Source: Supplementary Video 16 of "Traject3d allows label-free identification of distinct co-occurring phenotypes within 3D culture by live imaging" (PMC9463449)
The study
The authors grow single human prostate cancer cells (PC3 and sublines derived from them) into 3D structures on a thin layer of extracellular matrix, film them without labels, and use software to sort each tracked object by size, shape and movement into lettered states (A to P), then to group objects by their sequence of states over time into numbered trajectories.

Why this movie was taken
It is one of a set of animations, one per trajectory; this is trajectory 16. Left: letters stacked by the proportion of the group's objects in each state, in 12-hour bins. Second: map of states (principal components) with an example outline for each; grey lines and circles show the proportion of objects changing or keeping state. Third: phase-contrast image of one object chosen by computer to represent the group; outline colour gives its assigned state. Right: its area, displacement and distance travelled against frame number. Images were taken hourly, 10x objective; the clock runs from 1 to 96 h. The cell line of this object is not stated, and no scale bar is visible.

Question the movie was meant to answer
How do the shape, size, movement and assigned state of an object in this group behave over four days?

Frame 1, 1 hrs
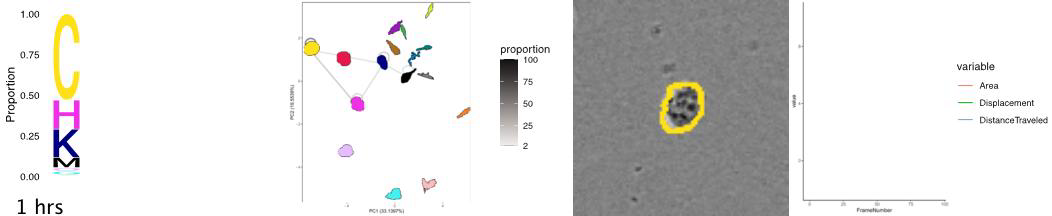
Prostate cancer cells seeded singly on a thin extracellular matrix layer can divide while staying attached, building a compact multicellular structure, or stretch out and crawl. Which they do depends on a balance known from other work: integrins grip the matrix, Rac-driven actin pushes out protrusions, actomyosin tension in the cortex rounds the surface, and cell-cell adhesion holds daughters together. PC3 cells come from a bone metastasis and can shift between rounded and elongated forms. The experiment asks whether objects sharing a sequence of states hold one form or switch over four days, and how growth relates to movement.

At 1 h, the representative object is compact and slightly oval, with a smooth margin and no obvious protrusions, and is assigned to state C, whose example outline is also round. Cortical tension probably outweighs protrusion, or the object has not yet spread on the matrix. Its mottled interior could be one granular cell or a few packed cells; without a nuclear label or scale, phase contrast cannot decide. The group is already mixed: about half its objects are in C, with most of the rest in H and K and a few in M. Growth and movement have no plotted history yet.

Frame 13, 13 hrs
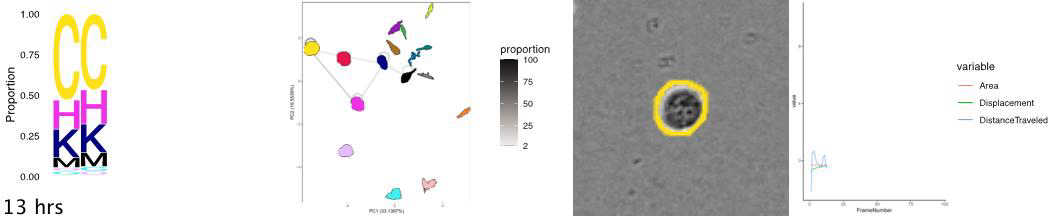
The object has settled on the matrix as a near-circular body, which fits cortical actomyosin tension winning over matrix-driven spreading. Between 1 and 2 h its outlined area grows by about a quarter and a bright phase rim forms, suggesting a taller, more curved body; after that it enlarges by less than a tenth to 13 h. No protrusion extends. The rounded form lasts most of the interval, whereas mitotic rounding usually lasts about an hour, so a single division is an unlikely explanation. If several cells are packed inside, adhesion between them could also be smoothing the surface, but no cell boundaries or division can be resolved.

The assigned state is less steady than the form: the object leaves C briefly at about 3 h for a minor state and at 6 to 7 h for H, then stays in C from 8 h. Since its shape hardly differs at those hours, these are probably small changes in outline near a state border rather than real switches.

The body barely leaves its starting place relative to nearby debris. The plotted distance bumps near 3 and 11 h recur at the same hours in animations of other trajectories, so they probably come from the recording rather than from this object moving. Across the group, C falls slightly below half as H gains a little, so most objects keep their early mix of forms.

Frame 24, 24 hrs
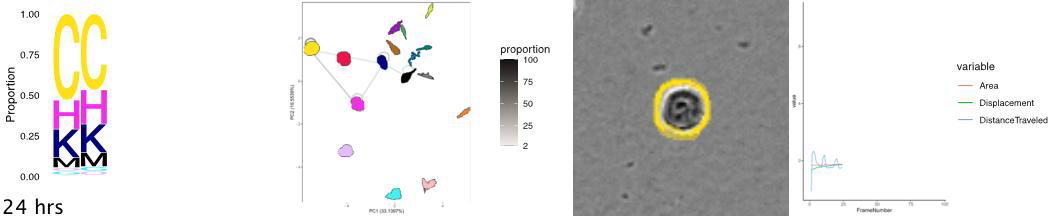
The object holds its sphere through the first day while its interior keeps rearranging, so the rounded form is a stable state of a live structure rather than an inert one. From 13 to about 17 h the interior shows scattered dark patches. By 19 to 22 h these give way to a curved dark band beneath the rim, and by 24 h the pattern has changed again. Organelle or nuclear movement in one cell, cells shifting inside a small cluster, or slow rotation of the whole could each produce this; a focus change may contribute, and hourly images cannot separate them.

No protrusion or cleavage furrow appears. The dark body inside the rim does not widen over these hours, so there is no clear outward growth, although a division within the same outline could go unseen. Against fixed debris the body drifts by only about a tenth of its outlined diameter, probably because cortical tension still outweighs spreading; the distance bump near 20 h is again shared with other trajectories and does not report movement of this object. It remains in C, and the group's mix is unchanged.

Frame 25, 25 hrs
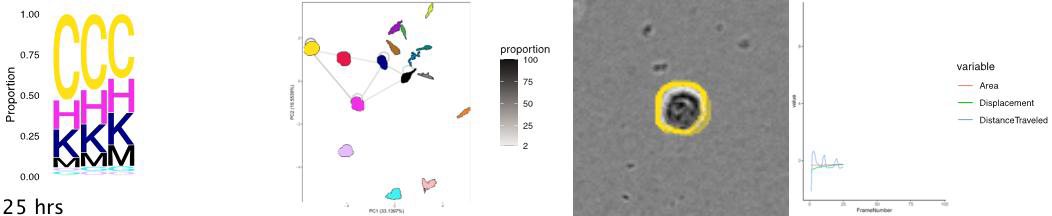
The group is starting to loosen from its roundest form, while the representative object holds its sphere. In the newly displayed third 12-hour bin, C falls from just under half of objects to about two-fifths. M takes most of that share, K gains a little and H barely changes. The example outlines for K and M are less regular than C's, and M's is slightly drawn out, so some objects have probably let protrusion or uneven growth distort a margin that cortical tension had kept round. The bin pools many hours and appears whole at its start, so this is a slow drift, not a switch within one hour.

The state map adds a route. Earlier bins linked C with H and K, H with K, and K with M; now a link between H and M appears, while none joins C to M directly. Objects therefore probably reach the drawn-out form through H or K rather than in one jump from the roundest form.

The object itself stays in C, with almost no change in place or area and no protrusion or furrow. Its dark interior pattern has shifted again, so rearrangement inside the stable outline continues.

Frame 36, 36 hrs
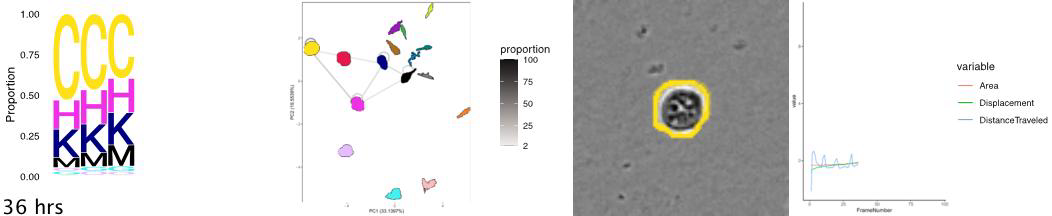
The rounded structure is reorganising inside while its outer form holds. From about 29 h, a dark, compact body stands out off-centre and stays in nearly the same place through 36 h. From 31 h, bright patches appear around it, and by 34 to 36 h the interior is divided into coarse dark and bright domains. Because that body keeps its position for several hours, continuous in-plane rotation of the whole now looks less likely. Enlarging vacuoles in one cell, or boundaries emerging between a few packed cells, could both give this texture, and a focus change may sharpen it; no division is resolved.

The margin remains smooth and without protrusions, so the object stays in C, probably still held round by cortical tension. Its outlined area rises by about a tenth between 25 and 36 h, a first hint of slow enlargement, and its body stays in place relative to debris. The distance bump near 31 h is shared with other trajectories, so it does not show local jostling. The group's proportions belong to the same 12-hour bin and add nothing new.

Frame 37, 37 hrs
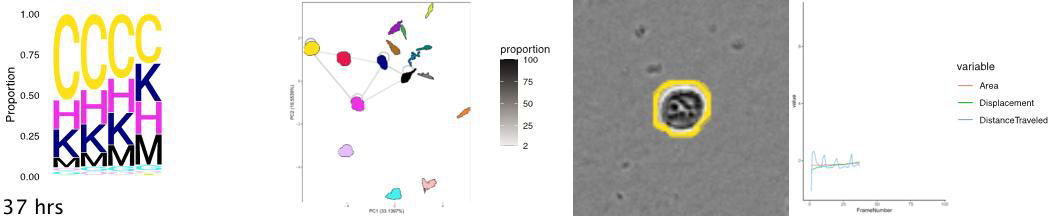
The group continues to loosen from its roundest form, and the drift has gone further in the second day. In the new 12-hour bin, C drops from about two-fifths of objects to about three-tenths. M rises to nearly a fifth, K gains a little and overtakes H, and H stays near a fifth. Rising shares of the less regular outlines in K and M would fit protrusion or uneven growth increasingly overcoming the cortical tension that rounds the margin, although outlines alone cannot separate the two. The stepwise loss of C over successive bins suggests that objects leave it at different times rather than together. As before, the bin is pooled, so none of this happened within the hour.

The representative object does not share in this shift: it stays in C with a smooth margin, nearly flat area and displacement, and no protrusion or resolved division. Its coarse interior domains have only shifted slightly, so it now represents a shrinking, though still the largest, share of the group.

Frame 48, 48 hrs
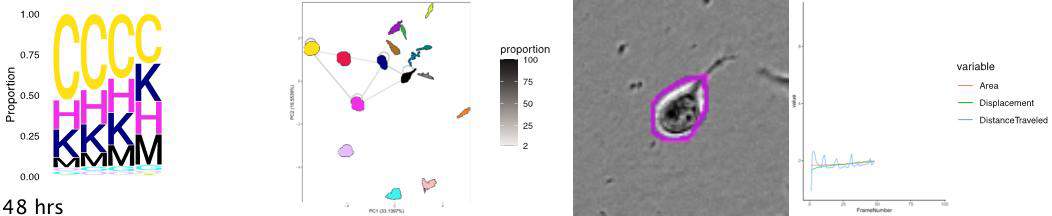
The object breaks its round symmetry after more than 40 h and its body begins to follow the break: protrusion now locally overcomes the cortical tension that held the sphere. It is still round at 41 h. By 43 to 44 h a hair-thin process extends from one side; it fades at 45 to 46 h, then returns longer and thicker. The body tapers toward it, and by 48 h it is a teardrop drawn into a long, curved process. Because the process appears before the body deforms, it probably grips the matrix and pulls, with actin and microtubules likely supporting it. It reaches ground the body never occupied, which argues against a retraction fibre. A dark strand, perhaps part of another cell, enters beyond its tip from 46 h, but no contact is visible.

The body also translocates. Between 41 and 48 h it moves about a quarter of its outlined diameter toward the process. On the opposite side it leaves a dark spot, first seen at 44 to 45 h, which stays fixed on the matrix as the body pulls away: an old attachment or uncovered debris rather than a second growing protrusion.

The object leaves C at 43 to 44 h, is back in C at 45 to 46 h while the process is faint, and is out again by 48 h, passing through H toward K, so the first exit was unstable. It now joins the group's drift away from C.

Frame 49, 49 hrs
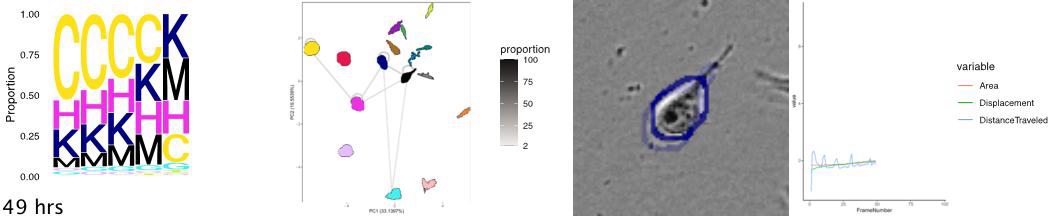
The group has now passed a tipping point: its roundest form, the largest share for two days, has become a minority. In the new 12-hour bin, C falls from about three-tenths of objects to under a fifth, M climbs from nearly a fifth to about a quarter, and K gains less but is now the largest share. H changes little. The state map shows the route narrowing: C keeps a link to H but loses its direct link to K, while H connects to both K and M. Objects therefore probably leave the round form through H before they elongate, so H can hold its share while objects pass through it. New, faint links also join K and M to a state with a ragged outline.

The representative object takes the same route, passing through H at about 48 h to K. Its process persists and its body has edged slightly further toward it, so the polarity is holding and the matrix grip probably still bears load. The faint second outline beyond the opposite end matches the object's outline in the following hour, blended in by the animation, so it is not a flat protrusion.

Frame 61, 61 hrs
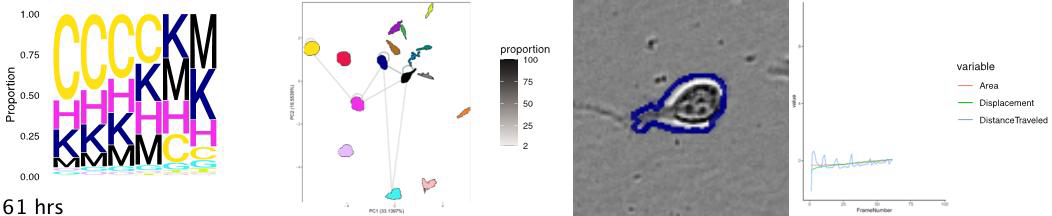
The object reverses its polarity: it withdraws its first process, builds a new one on roughly the opposite side, and its body shifts back, so the axis I described as holding at 49 h was temporary. At 50 h the first process is still long; by 52 h only a thin remnant persists, and it is gone by 56 h. The body rounds up meanwhile, moving through H with brief returns toward C at about 52 and 56 h, as if adhesion there weakened and cortical tension regained ground. A new process is faint at 56 h and clear by 57 h. It has a broad base by 59 h, when the object is scored M, and at 61 h its fine tip reaches far beyond the outline, now K.

The body tracks these changes. It had moved about half its early outlined diameter from its starting place by 50 h; between 51 and 61 h it retraces much of that way toward the new process, its rear edge following by about a fifth of a diameter. Protrusive activity has probably shifted to a new site that now pulls the body. The strand of a possible neighbour stays near the first process throughout, so avoidance is conceivable, but no contact is seen.

The interior now shows an oval with several dark spots, perhaps one nucleus with nucleoli, though packed cells remain possible. In the group's new bin, M reaches about a third and leads K slightly, while C falls below a tenth.

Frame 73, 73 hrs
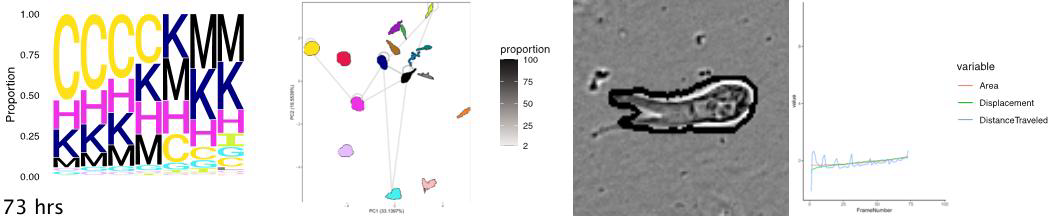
The object turns its thin process into a broad arm and its body follows, so the second polarity holds where the first collapsed. At 61 to 65 h the process stays mostly hair-thin while the body shortens and returns briefly to H at 65 h. Widening is faster: from 66 h the arm is thick enough to be caught in the outline, and the object is scored M from then to 73 h. At 68 h the outline runs along the whole fine process to a clump of debris, so its greatest length is partly a tracing effect; by 69 to 70 h the arm is a wide, flat extension. Actin-driven spreading anchored by matrix adhesions probably fills it. By 73 h its front has split into two prongs, one ending in a fine process, perhaps competing protrusion sites.

Relative to nearby debris, the rear edge has shifted about a quarter of the body's outlined width toward the arm since 61 h. The outlined area grows by about half, mostly from the arm, so this is largely spreading. Several ring-like profiles with dark centres remain in the body, and at 72 to 73 h a dark line crosses the base of the arm; nucleoli, vacuoles, the edge of a nucleus or a boundary between cells are possible.

In the group's new bin, M's rise stalls near three-tenths, level with K, while H shrinks. A slender, spindle-like state appears, linked on the map to both K and M.

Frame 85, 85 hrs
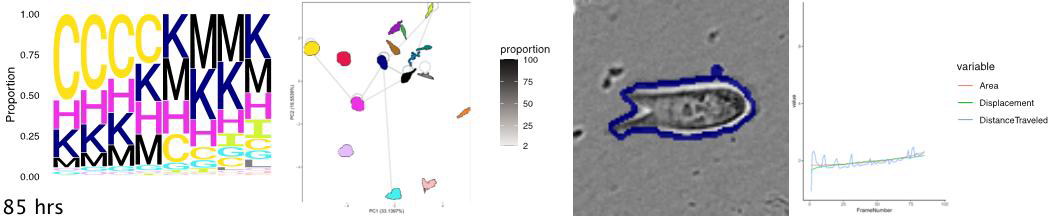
The object fills its arm from behind, turning a rounded body with a broad extension into one thick, blunt cell body or small cluster. It first stretches, with both prongs longest around 77 h. From 83 h the arm thickens, and by 85 h the whole is shorter and wider, with two stubby prongs at the leading end. Cytoplasm or cells probably move into the arm as contractility draws the prongs back: at 74 to 76 h a ring-like profile lies just behind the dark line at the arm's base, and from about 77 h a ring with a dark centre, perhaps a nucleus with a nucleolus, stands out there as that line fades.

The rear edge keeps advancing. Relative to debris it moves about another quarter of a body width toward the arm between 73 and 85 h, so the translocation that began earlier is sustained, at well under a body width per day. The outlined area peaks near 83 h at about three times that of the early sphere and then eases as the prongs shorten. The object scores K from 74 h, with one brief exit toward M at 84 h.

In the group's last bin, M falls to about a fifth and the spindle-like state grows to roughly a tenth; K leads, with C still small. Forms diversify rather than return to round.

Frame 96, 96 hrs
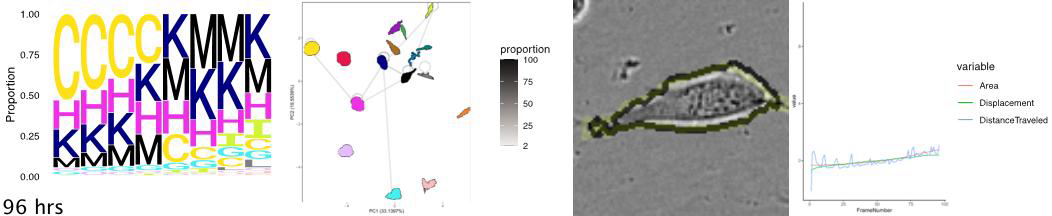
The object abruptly lets go of its elongated form, rounds up and respreads within about three hours, so the round state remains reachable even late on day four. Its two prongs have merged into one tapering end by 90 h; at 91 h it is a sphere scored C, with both ends drawn in. At 92 h it is still round, with small blebs or protrusions on one side, and scored H. By 93 h it is drawn out again (K), by 95 h it tapers at both ends in the slender, spindle-like state, and at 96 h its state colour lies between that state and M.

Because the whole object becomes one smooth sphere, a single large cell now looks more likely than a cluster. This sphere is about a third wider than the early one, which would be more than twice the volume, so the object has truly grown as well as spread. Mitotic rounding would fit, especially as the ring-like interior profiles give way to uniform granules, and mitotic swelling could add to the size, but no furrow or second daughter is visible. Detachment is an alternative: in HeLa cells, partial loss of adhesion makes interphase cells round by actomyosin contraction, with retraction fibres much like those of mitosis (PMC10165398). Failed division also remains possible.

It rounds within its former footprint and respreads along the same axis, as cells often do by following retraction fibres (PMC7614879). The body lies nearly one early outlined diameter from its starting place. The group's proportions are unchanged within this bin.

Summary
Prostate cancer cells on matrix balance cortical tension, which rounds them, against protrusion and adhesion, which stretch them. The representative object stayed round and unbranched for about 42 h, with brief changes of assigned state at 3 and 6 to 7 h, while its interior rearranged. At 43 to 44 h it extended a hair-thin process; by 48 h it was a teardrop and its body had moved toward the process. It withdrew that process by 56 h, built another on roughly the opposite side by 57 h, and its body moved back that way. The second process widened from 66 h and the body filled it, with the rear edge still advancing at 85 h. At 91 to 92 h the object was spherical again, then respread along the same axis into a tapered form by 95 h. These changes suggest protrusion progressively overcoming tension, reversibly. The group moved the same way: C fell from about half of objects to under a tenth, M peaked near a third in the bin starting at 61 h, K led at the end and a spindle-like state appeared. No division was resolved. Because the whole object rounded into one sphere, a single large cell is more likely than a cluster.

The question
The movie answers most of this. Shape and state are clear: long stability, mostly in C (1 to 42 h), then elongation (48 h), reversed polarity (61 h), a broad arm (73 h) and a tapered form (95 h). The state map shows that objects in the group leave C for H or K, and from the fifth bin only through H, with no direct link from C to M. Size changes too. The outlined area roughly triples from 13 to 96 h, mostly by spreading, but the sphere at 91 h is about a third wider than the early one, more than twice the volume if both are spheres, so growth is real. Movement is slow but follows polarity: the body goes about half its early outlined diameter toward the first process by 50 h, turns back, and ends nearly one diameter from its start, on the side of the second arm. The plotted traces do not show this. They have no dip when the object rounds, and their distance bumps recur at the same hours in other trajectories' animations, so they are probably group averages with bumps from the recording. On the same axis, area and displacement do rise more steeply here than in the three other trajectories compared. One example cannot show variation within the group, and pooled 12-hour bins cannot time individual switches.

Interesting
First, a thin process preceded body deformation and movement at 43 to 48 h. It may test the matrix and anchor the body before elongation. I am moderately confident of the order, but not of the mechanism. Labelled actin, microtubules and paxillin, with traction imaging and integrin blockade, would test it.

Second, polarity reversed between 51 and 57 h, and the body followed each process in turn. The first adhesion may fail and free protrusive activity to move elsewhere; a strand, possibly a neighbouring cell, lay beyond the first process from 46 h, so avoidance is another guess, though no contact was seen. The reversal is clear; its cause is not. A Rac or Cdc42 biosensor filmed every few minutes over a wider field, with local photoactivation, could show whether the new site forms before or after the old one retracts.

Third, the object rounded at 91 h at more than twice its early volume and respread within hours, its ring-like interior profiles giving way to granules. This could be mitosis without resolved separation, failed division, or loss of adhesion followed by contraction, which rounds interphase HeLa cells in a similar way (PMC10165398). I am confident of the rounding and the growth but unsure of their meaning. A histone reporter with a membrane label would count nuclei before and after. Ect2 depletion could help separate the routes, because detachment-induced rounding does not need Ect2 (PMC10165398), whereas ROCK inhibition should block both.

